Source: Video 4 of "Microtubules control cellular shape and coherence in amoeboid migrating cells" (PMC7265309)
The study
The authors film mouse dendritic cells moving through collagen gels, microfluidic channels and under agarose, and use drugs and a gene knockout to test what microtubules and actomyosin contractility do in migration and cell shape.

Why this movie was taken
It tests cytoskeletal drugs on mature dendritic cells in a 3D collagen I gel with a soluble gradient of the chemokine CCL19. Bright-field, no fluorescent marker. Three separately acquired panels, left to right: control (DMSO); nocodazole (depolymerises microtubules); Y27632 (inhibits the kinase ROCK, which promotes myosin contractility) plus nocodazole. The file has a wide view of many cells (scale bar 100 µm), then a closer view of single cells (scale bar 10 µm). Images were taken every 60 s for 5 h; the caption gives 4-min intervals for the movie. The clock reads 00:00 in the first frame and about 103:00 (min:s) in the last; it probably restarts, with a different interval, at the closer view, but this is unsure.

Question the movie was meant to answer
How do the movement and shape of dendritic cells in a collagen gel compare between the three treatments?

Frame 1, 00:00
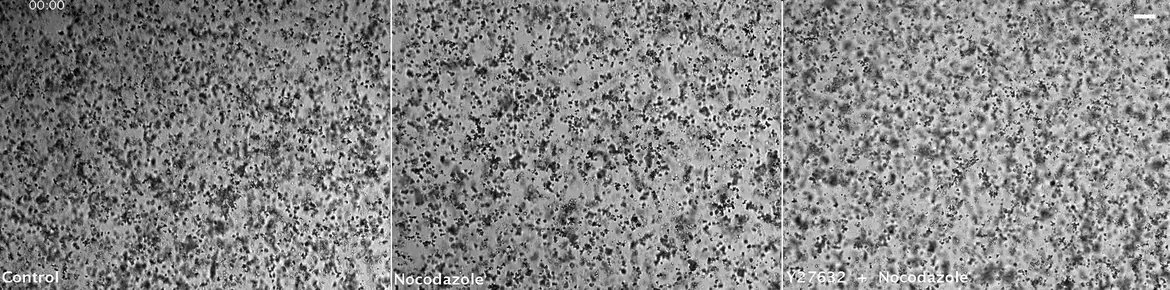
Mature dendritic cells crawl through a fibrous collagen I mesh, using the receptor CCR7 to sense CCL19, the cue that in tissue draws them toward lymph nodes. From other work, these cells move in an amoeboid way with little adhesion: actin polymerisation pushes protrusions into the pores of the mesh, while myosin II contraction retracts the rear and squeezes the nucleus through. Microtubules probably help keep one cell's competing protrusions coordinated. They also hold the RhoA activator GEF-H1 inactive, so nocodazole can release it and raise contractility through ROCK. The double treatment asks whether blocking ROCK with Y27632 reverses what nocodazole does, which would separate excess contraction from other losses of microtubule function.

At this starting point, cells are spread densely through the gel in all three conditions, some sharp and others blurred because they sit at different depths. Neither a migration front nor a cell-depleted zone is obvious, so no population has visibly shifted along the gradient yet. Most cells appear as compact dark bodies, single or in small clusters, and their fine protrusions cannot be resolved at this magnification. Speed, direction and drug effects cannot be judged from one frame, and the panels already differ in focus and lighting, so each is best compared with its own later frames.

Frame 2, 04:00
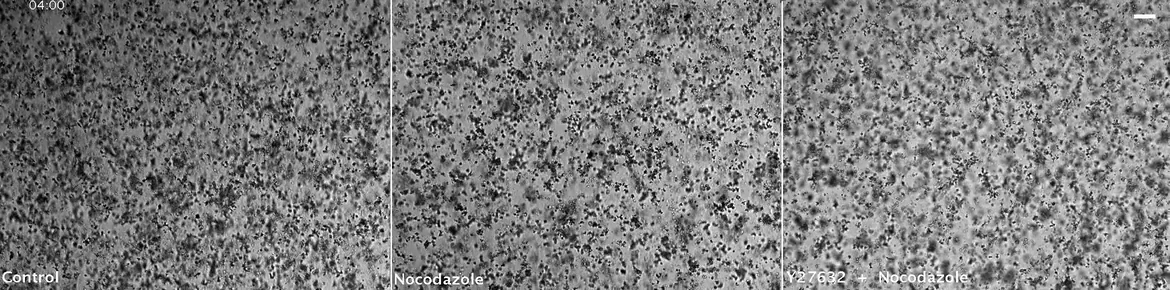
Dendritic cells change position and shape within 4 min in control and nocodazole alike, so the motile machinery is running from the start with or without microtubules. In control, many single cells and small groups are replaced while a dense clump and a straight streak in the gel stay put, so the change comes from cells rearranging rather than from the whole field drifting. Actin-driven protrusion into pores with myosin-driven retraction of the rear would produce this. Nocodazole-treated cells reshuffle at least as much over this step, and their larger groups stay recognisable, as they do in control. Losing microtubules has therefore not visibly slowed cells yet.

With Y27632 added the picture changes least, but many of those cells are deep and blurred, which hides small movements, so this cannot be credited to ROCK inhibition.

In other studies dendritic cells in collagen cover several micrometres per minute, so a shift of a cell length or two is plausible, but neighbours are too crowded to match across one step. No shared direction of movement is evident in any panel.

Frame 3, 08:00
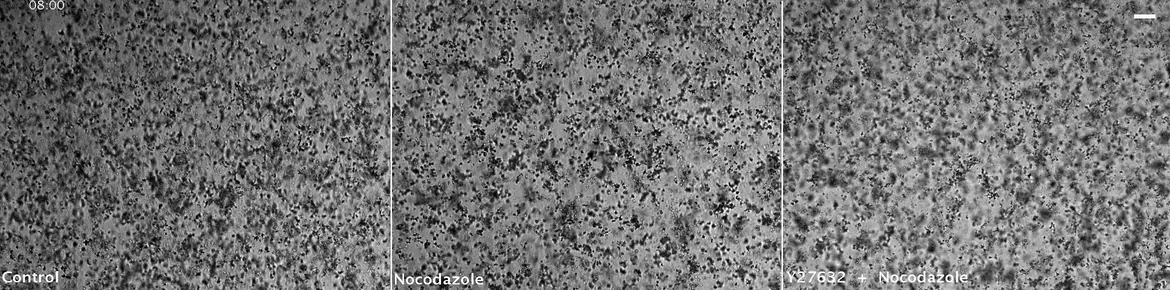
Control dendritic cells keep moving and changing shape, so the activity of the first 4 min was not a brief start-up response. Elongated cells seen at 04:00 have left, rounded up or gone out of focus by 08:00, and new small groups of dark bodies have formed elsewhere, while several large blurred clumps and a streak in the gel stay put. Such fast turnover fits weakly adhesive cells that extend and retract within minutes. The dense clumps may be deeper or less motile cells.

Nocodazole-treated cells also keep reshuffling locally at a rate like that of control, within groups that hold together, so the drug has not visibly separated the two populations. Local jostling without microtubules is plausible, because actin and myosin are intact and released GEF-H1 would if anything raise contraction.

The double-treated field remains the steadiest, but its blur prevents calling that a loss of motility. A small common shift of both drug-treated fields is more likely the gel settling than migration, and no population yet moves along a CCL19 gradient.

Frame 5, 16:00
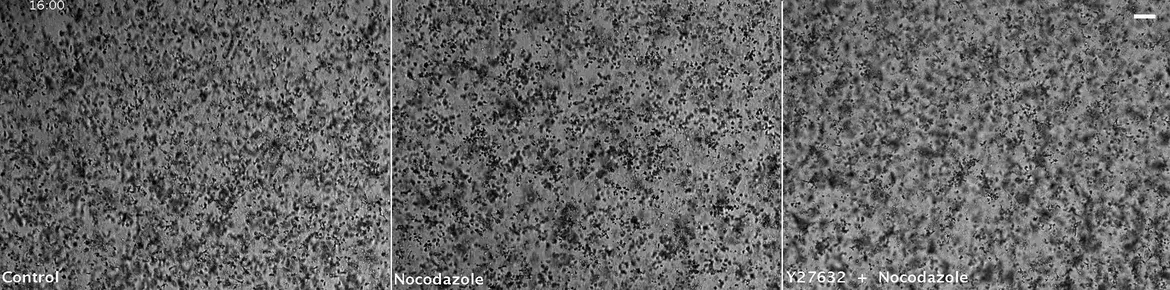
Control dendritic cells keep exchanging positions through the collagen, and a first weak bias appears: slightly more of them shift one way along a common axis than the opposite way or sideways. More cells also look drawn out along that axis by 16:00. This would fit cells beginning to polarise toward CCL19, with actin pushing the front and myosin II pulling in the rear, but the excess is still small. One dense clump has loosened while another nearby persists, so some clustered cells may be able to leave.

Nocodazole-treated cells remain mostly compact but keep reshuffling within recognisable groups. At the scale of groups, control and nocodazole have changed about equally since 00:00, so the drug effect on dispersal has not yet shown itself.

With Y27632 added, the main groups stay in place. Some cells there look small and branched, but whether these are protrusions or touching neighbours cannot be resolved. Both drug-treated fields have moved together by about 5-10 µm, the opposite way to the control bias; a whole field moving as one is more likely the gel settling than migration.

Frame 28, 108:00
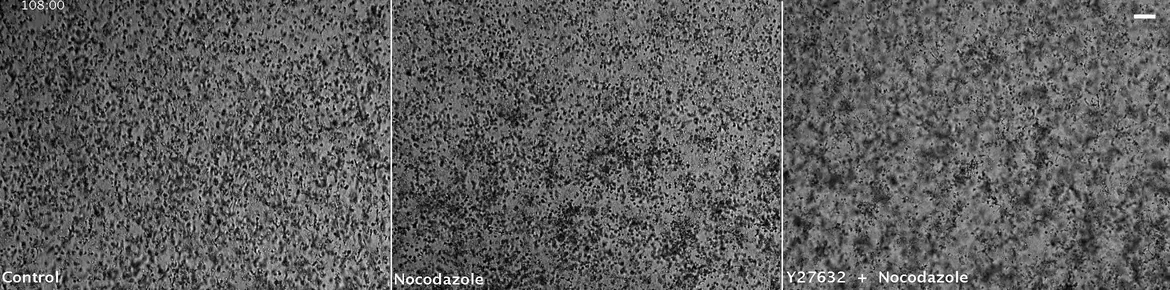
Control dendritic cells now migrate as a population in one shared direction, the main event of this interval. Among bodies that can be followed for about 12 min, nearly half move that way by 48:00-108:00, against about one in seven the opposite way or sideways, and the net advance averages about 1 µm/min. Individual tracks run straight at about 3 µm/min, while some cells and gel features stay put, so this is crawling rather than drift. Cells become more drawn out along the same axis. One-way travel fits CCR7 guidance up the CCL19 gradient; aligned collagen alone would let cells go both ways. New cells replace those that leave, so no front or depleted zone forms. The clumps of 16:00 break up by about 32:00-48:00.

Nocodazole-treated cells show only a slight bias the same way, and several dense groups persist while small compact cells fill the gaps. Without microtubules, excess contraction or poorly coordinated protrusions probably waste many steps.

With Y27632 added, most followed cells stay where they are, and blurred groups persist. ROCK inhibition has thus not restored control-like migration, though blur may hide some movers.

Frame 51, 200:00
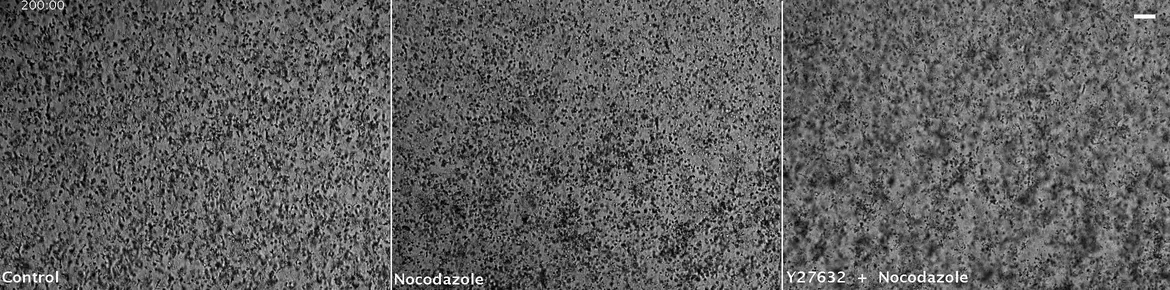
Control dendritic cells keep streaming in the same direction more than three hours in: about half of those that can be followed move that way, three times as many as move the opposite way. They remain drawn out along this axis, so front-rear polarity is sustained rather than rebuilt at random, as expected of cells reading a lasting CCL19 gradient. The frames do not show where the source lies. Small groups form and are gone within about a quarter of an hour as cells pass one another.

Nocodazole-treated cells now show the same direction more clearly. About a third move along it, twice the number in any other direction, and single tracks can run as fast as in control, while at least a quarter stay still. They can therefore still sense and follow the probable cue without microtubules, but fewer do so at any time. Most look compact, and their dense groups loosen only gradually.

With Y27632 added, fewer than one in five followed cells move along the axis, only slightly more than in other directions, and blurred groups largely persist. Lower myosin contraction may slow passage through pores; Y27632 alone slows mature dendritic cells in collagen without disturbing their orientation (PMC6474329).

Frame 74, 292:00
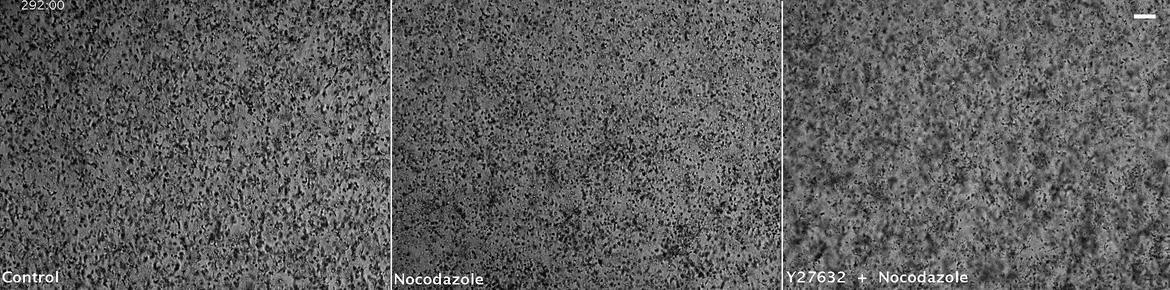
Control dendritic cells are still migrating in their shared direction nearly five hours in, about half of the followed cells at a time, so neither the motility machinery nor the guidance has run down. Some now lie oblique to the common axis and the overall alignment relaxes slightly, probably because each cell follows local pores on its way. The field stays evenly filled because arriving cells replace those that leave.

Nocodazole-treated cells increasingly travel the same way, more than a third of those followed, while about a quarter stay still and a compact knot or two remains recognisable. The broad dense areas thin out as movers leave. Microtubules are therefore not needed for dendritic cells to pick the direction here. Their loss seems rather to reduce how many cells move on at any moment, consistent with excess contractility or poorly coordinated protrusions.

With Y27632 added, about a fifth of followed cells move along the axis and nearly half stay still, while blurred deep groups soften but persist. ROCK inhibition has not restored control-like migration. The blur could hide some faster cells, and shape needs closer views.

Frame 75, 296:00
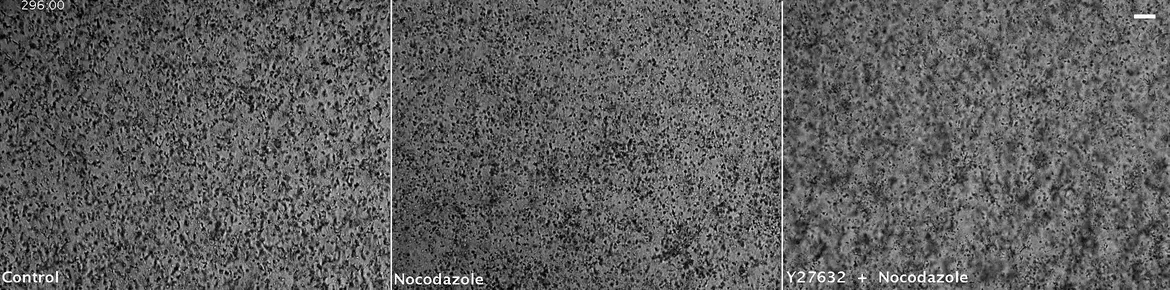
Control dendritic cells are as mobile at the end of five hours as in mid-movie, and over the last quarter of an hour they still favour their shared direction more than two to one over its opposite. In this single 4-min step most sharp cells and small groups rearrange, while a blurred dark clump and a curved, drawn-out cell beside it hold their places. The gel itself has therefore not drifted, and not every control cell is moving at once; a tight pore could hold a cell back.

Nocodazole-treated cells also rearrange locally almost as much over this step, and over the last quarter of an hour about 40% of those followed move the same way as control. The compact knot stays, so movers pass a less mobile remainder. Loss of microtubules has left these cells able to migrate directionally but slower to disperse as groups.

With Y27632 added, blurred deep groups persist with only minor changes among sharper cells, and a weak bias in the shared direction. Blocking ROCK has thus not restored control-like migration at population scale. Whether it lets cells extend again depends on single-cell shape, which this magnification cannot show.

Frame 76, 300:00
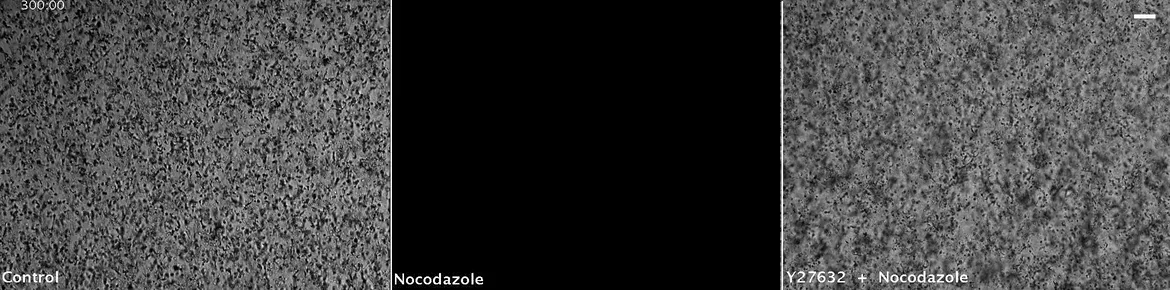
Control dendritic cells still fill the gel as a dense, mobile population at five hours, rearranging over this last step as much as over the one before. Their elongation along the direction of travel is essentially unchanged, so polarity has been kept to the end. The even spread does not argue against chemotaxis: a steady stream with cells arriving as others leave would look like this, and the one-way movement of the preceding hours is the better evidence.

With Y27632 added, the blurred deep groups broadly persist and the sharper cells change little, so ROCK inhibition still gives no visible return to control-like migration.

The nocodazole panel has no image here, most likely because its separate recording ended. It says nothing about cell death or departure, and the last evidence for those cells is 296:00, when most looked intact and compact and many were moving in the shared direction. Whether blocking ROCK relieves excess contraction still has to be judged from single-cell shape.

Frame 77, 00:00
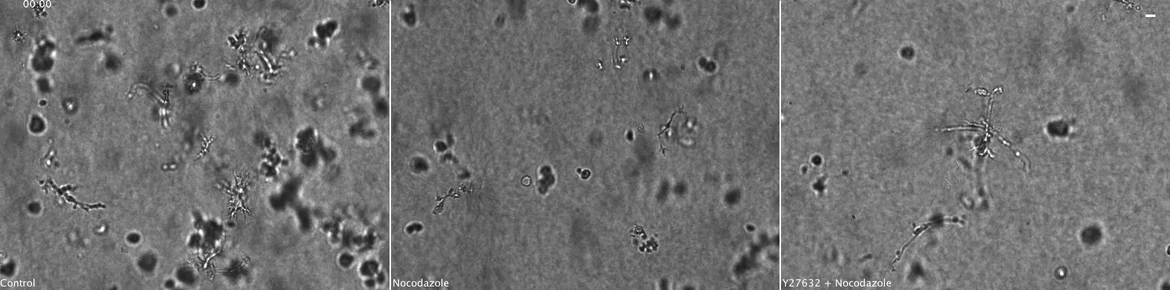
This closer view shows how dendritic cells are shaped under each treatment. It is a cut to a new recording with the clock restarted, so it does not show a change since 300:00. Control cells in focus are branched, with short, ragged processes along a drawn-out body or around a compact one, as expected if actin pushes into several pores while contraction retracts the losing branches.

Nocodazole-treated cells include compact or lumpy bodies, but a few have a thin, bent body with small forked tips. Loss of microtubules therefore does not abolish protrusion, which qualifies my earlier "mostly compact". Many smooth dark bodies in all three panels are out of focus, so they cannot be counted as rounded.

With Y27632 added, one cell, or several overlapping, sends long, slender arms in several directions, and another is stretched thin. Weakened ROCK-driven retraction would probably allow this, but extension alone is not rescued migration.

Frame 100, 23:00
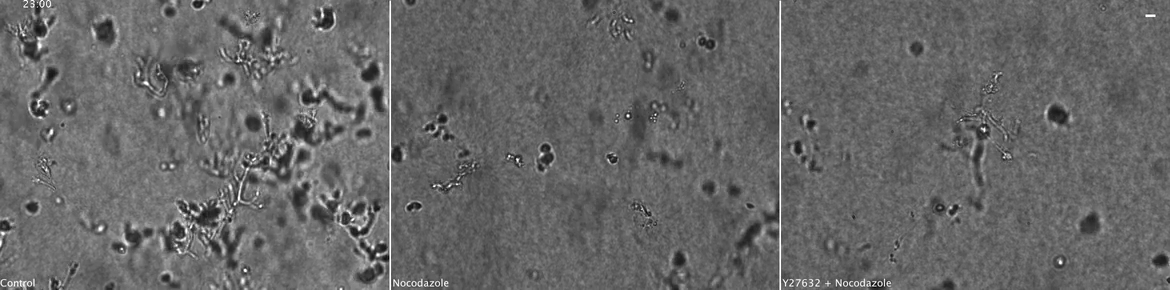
Both drug-treated panels now show cells losing parts of themselves. With nocodazole, a cell made of rounded lobes sends out a frilly tuft that lengthens by 10:00 into a forked shaft about 50 µm long. Its lobes shrink to granules left at the base, and by 23:00 the shaft has drawn up into a separate beaded clump. Without microtubules to coordinate them, one part probably pulls away from another; in other work, microtubule loss in complex 3D surroundings causes just such loss of coherence and fragmentation (PMC7900162). A second, thin cell branches and then condenses without travelling.

With Y27632 added, the stretched neighbour breaks: its long tail parts at about 03:00-04:00, the near end snaps back into the body, which rounds up by about 10:00, and the far end remains stranded as beads. The many-armed cell stays put while its side arms shorten. Reduced contraction has thus not prevented rupture.

Control cells remodel but stay whole here. A star-like cell with short ragged processes is by 04:00 a straight trunk forked at both ends, and holds this shape through 23:00 while neighbours rearrange. Opposing protrusions may pull evenly, although overlapping cells could contribute.

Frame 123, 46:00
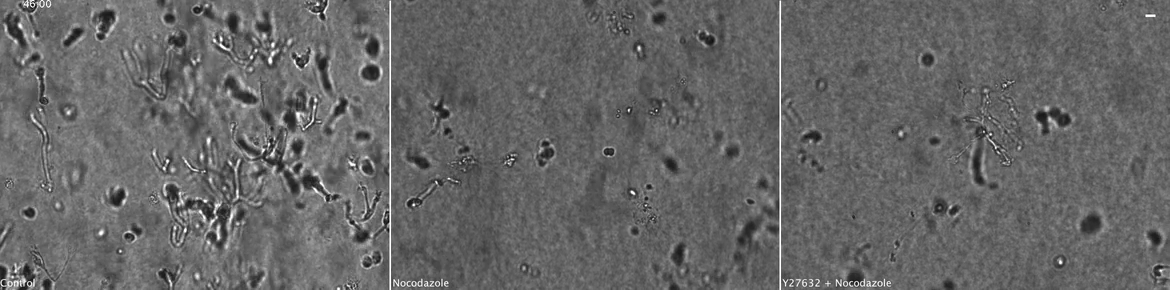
Control dendritic cells now favour fewer, longer arms over many short ragged ones, which suggests that winning protrusions are stabilised while losing ones retract. From about 34:00 the upper end of the forked trunk separates from a neighbouring cell that opens into a broad V, so the trunk I described partly reflected overlapping cells. Beside the far edge, a small branched form lengthens steadily into a bent process some 85 µm long, though cells end to end could look similar.

One nocodazole-treated cell completes its break-up: the beaded clump divides into separate round beads by about 34:00, and these then lie still beside the granules, as expected of fragments that no longer crawl; death cannot be judged without a marker. Others still extend. A thin process reaches a compact dark body at about 34:00-36:00 and stays attached as a shaft, and a rounded cell stretches into a dumbbell about 30 µm long, then gathers up again by 46:00.

With Y27632 added, the many-armed cell or group again has long, thin, beaded arms. At the end of one, a small ragged body separates by about 43:00-46:00, a detached piece or a small neighbour. Weak contraction probably permits extension without holding its parts together.

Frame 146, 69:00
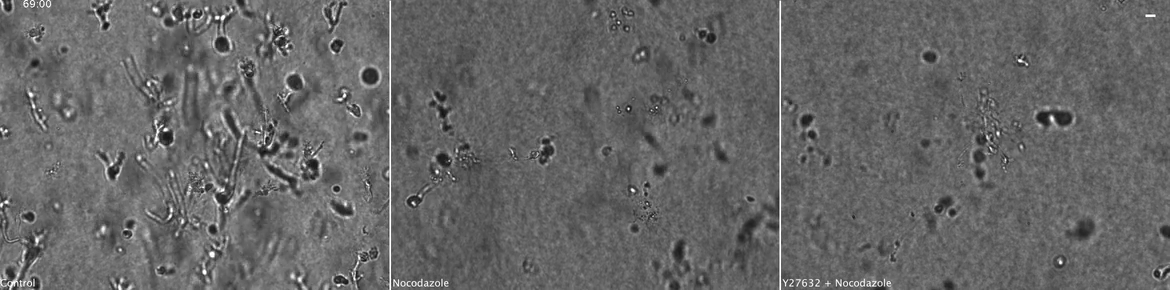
Control dendritic cells now show clear travel. A compact body led by short ragged processes covers about 60 µm from 50:00 to 69:00 (roughly 3 µm/min), and others advance the same way more slowly. The long bent cell shows how: its front gains only about 20 µm while its rear is pulled in by about 65 µm, as myosin-driven retraction would do. Straight, bright-edged lines near the moving cells may be stretched tails or channels in the gel. The shared direction fits CCL19 guidance. The forked cell loses most side branches while one arm lengthens until it meets or overlaps a neighbour by 58:00.

One nocodazole-treated cell also sets off: the former dumbbell stretches toward a nearby cluster from about 64:00, and by 69:00 its rounded body lies some 30 µm away, still tied by a thread to a beaded piece. Its rear fails to follow, as expected if protrusion and retraction are uncoupled. The granules and shaft keep their places.

With Y27632 added, the slender arms become more beaded and the thick part rounds into three dark swellings by 62:00, which could be pearling, fragmentation or separate cells. The small ragged body moves about 30 µm away.

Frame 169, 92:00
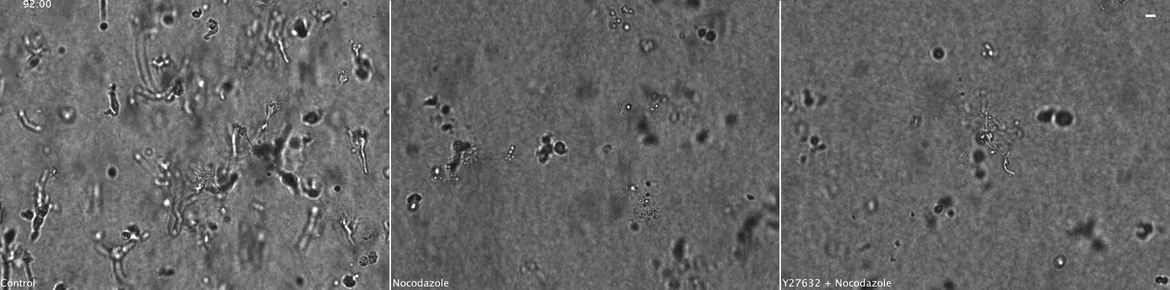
Control dendritic cells settle competing protrusions and move on. One extends two arms as a V, draws its body into one by about 74:00 while the other is lost, and then travels; it is about 65 µm further on by 92:00. A round dark body stays at the fork, a neighbour or a part left behind. Another body led by ragged processes covers about 55 µm, slowing from nearly 3 to under 2 µm/min near a pair of long lines, perhaps a channel it must squeeze into. A frilly front spreads and narrows on a thin stalk above a group of dark bodies.

The moving nocodazole-treated cell loses its rear: the thread breaks at about 70:00-71:00, the body passes across the cluster and rounds up on its far side by 75:00, some 50 µm from its start, and the beaded piece stays behind. It then rests. The shaft is also lost, stranding its rounded end. These cells can move, but leave parts behind when they do.

With Y27632 added, thin branches join many of the beads and a short curved arm lies beside the swellings. The cell may therefore be partly connected, still without relocating.

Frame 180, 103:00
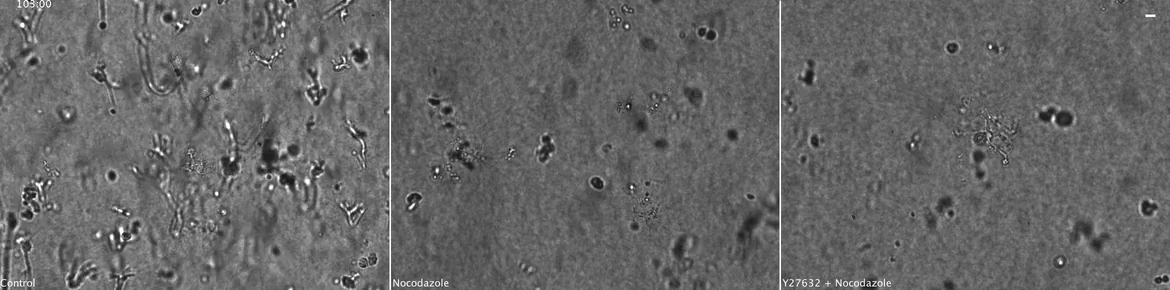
A control dendritic cell frees itself and crawls off: the frilly front on its stalk parts from the segment behind it at about 94:00, keeps its ragged leading processes, and travels almost 50 µm by 103:00 (4-5 µm/min), where it opens into a V. A short stalk stays near the dark bodies, so a tail may have been left or another cell's process exposed. The earlier V cell also advances, but trails a thin tail about 40 µm long whose bead-like end stays anchored.

The rounded nocodazole-treated cell leaves the cluster at about 93:00, covers about 55 µm by 100:00-101:00 (roughly 7 µm/min), then stops. Small rounded bulges and a trailing bead accompany it, and it briefly becomes two-lobed, so blebbing driven by excess contraction is plausible; nocodazole-treated T cells move this way in other work (PMC2808253). It heads away from the direction the control cells take, if the panels share an orientation.

With Y27632 added, the branched cell or group stays in place while its arms rearrange and the curved one loses its form. A small neighbour shifts about 25-30 µm. ROCK inhibition thus goes with branching here, not with restored migration.

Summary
Dendritic cells move through collagen by pushing actin-driven protrusions into pores, then pulling the rear along with myosin. From other work, microtubules coordinate competing protrusions and hold GEF-H1 inactive, limiting RhoA–ROCK contraction; losing them in complex 3D surroundings causes fragmentation (PMC7900162).

In the wide view, control and nocodazole cells reshuffled alike for the first 16 min. Control cells then streamed in one shared direction, about half of the followed cells at a time (108:00–292:00), single tracks running at about 3 µm/min. Nocodazole-treated cells joined the same direction later and in smaller numbers, rising to over a third by 200:00–292:00, while dense groups dispersed slowly. With Y27632 added, most stayed in place, with about a fifth moving that way.

In the closer view, control cells chose between protrusions, pulled in their rears and travelled 50–65 µm (50:00–69:00, 69:00–92:00). One nocodazole-treated cell broke into round beads (00:00–34:00); another moved off, snapped its rear thread (70:00–71:00), and later moved about 55 µm as a rounded body (93:00–101:00). With both drugs, one stretched cell lost its tail (03:00–04:00), and a many-armed cell or group stayed in place while its arms became beaded.

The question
Largely. Control cells are elongated, and the most of them migrate one way, probably up the CCL19 gradient, since gel features stay put and collagen alignment alone would allow both directions. Nocodazole leaves direction-finding and speed partly intact, but fewer cells move, they are mostly compact, and they lose parts of themselves. Adding Y27632 goes with long, branched, beaded arms in at least one cell or group (00:00, 46:00, 103:00), consistent with ROCK causing the compact shape, but restores neither migration nor coherence. In T cells ROCK inhibition did restore persistence after nocodazole (PMC2808253), while in dendritic cells Y27632 alone slows movement in collagen (PMC6474329), so slow migration in the double treatment need not mean failed rescue alone. No Y27632-alone panel is shown, the double panel is blurred, few cells are in close view, and the CCL19 source is not visible.

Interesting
1. Cells without microtubules come apart: beads at 26:00–34:00 and a snapped thread at 70:00–71:00 with nocodazole, and a broken tail at 03:00–04:00 with both drugs. In the same study's branched channels a nocodazole-treated cell also splits, only one piece keeping the nucleus. Confidence: moderate, because control cells may also leave tails or round bodies behind. Test: membrane dye, nuclear label and death marker, counting breaks per cell in each treatment.

2. Nocodazole-treated cells drift into the control direction only after an hour or more. Gradient sensing may survive while contraction or failed coordination delays getting started, or the gradient may build later in that gel. Confidence: high for the movement, low for the cause. Test: image the gradient with labelled CCL19, and wash the drug out.

3. A rounded nocodazole-treated cell moves at about 7 µm/min (93:00–101:00) after shedding its rear and resting. Bleb-based movement may replace branch-led crawling. The displacement is clear; the mechanism is a guess. Test: image F-actin and myosin II in 3D, then inhibit myosin acutely.

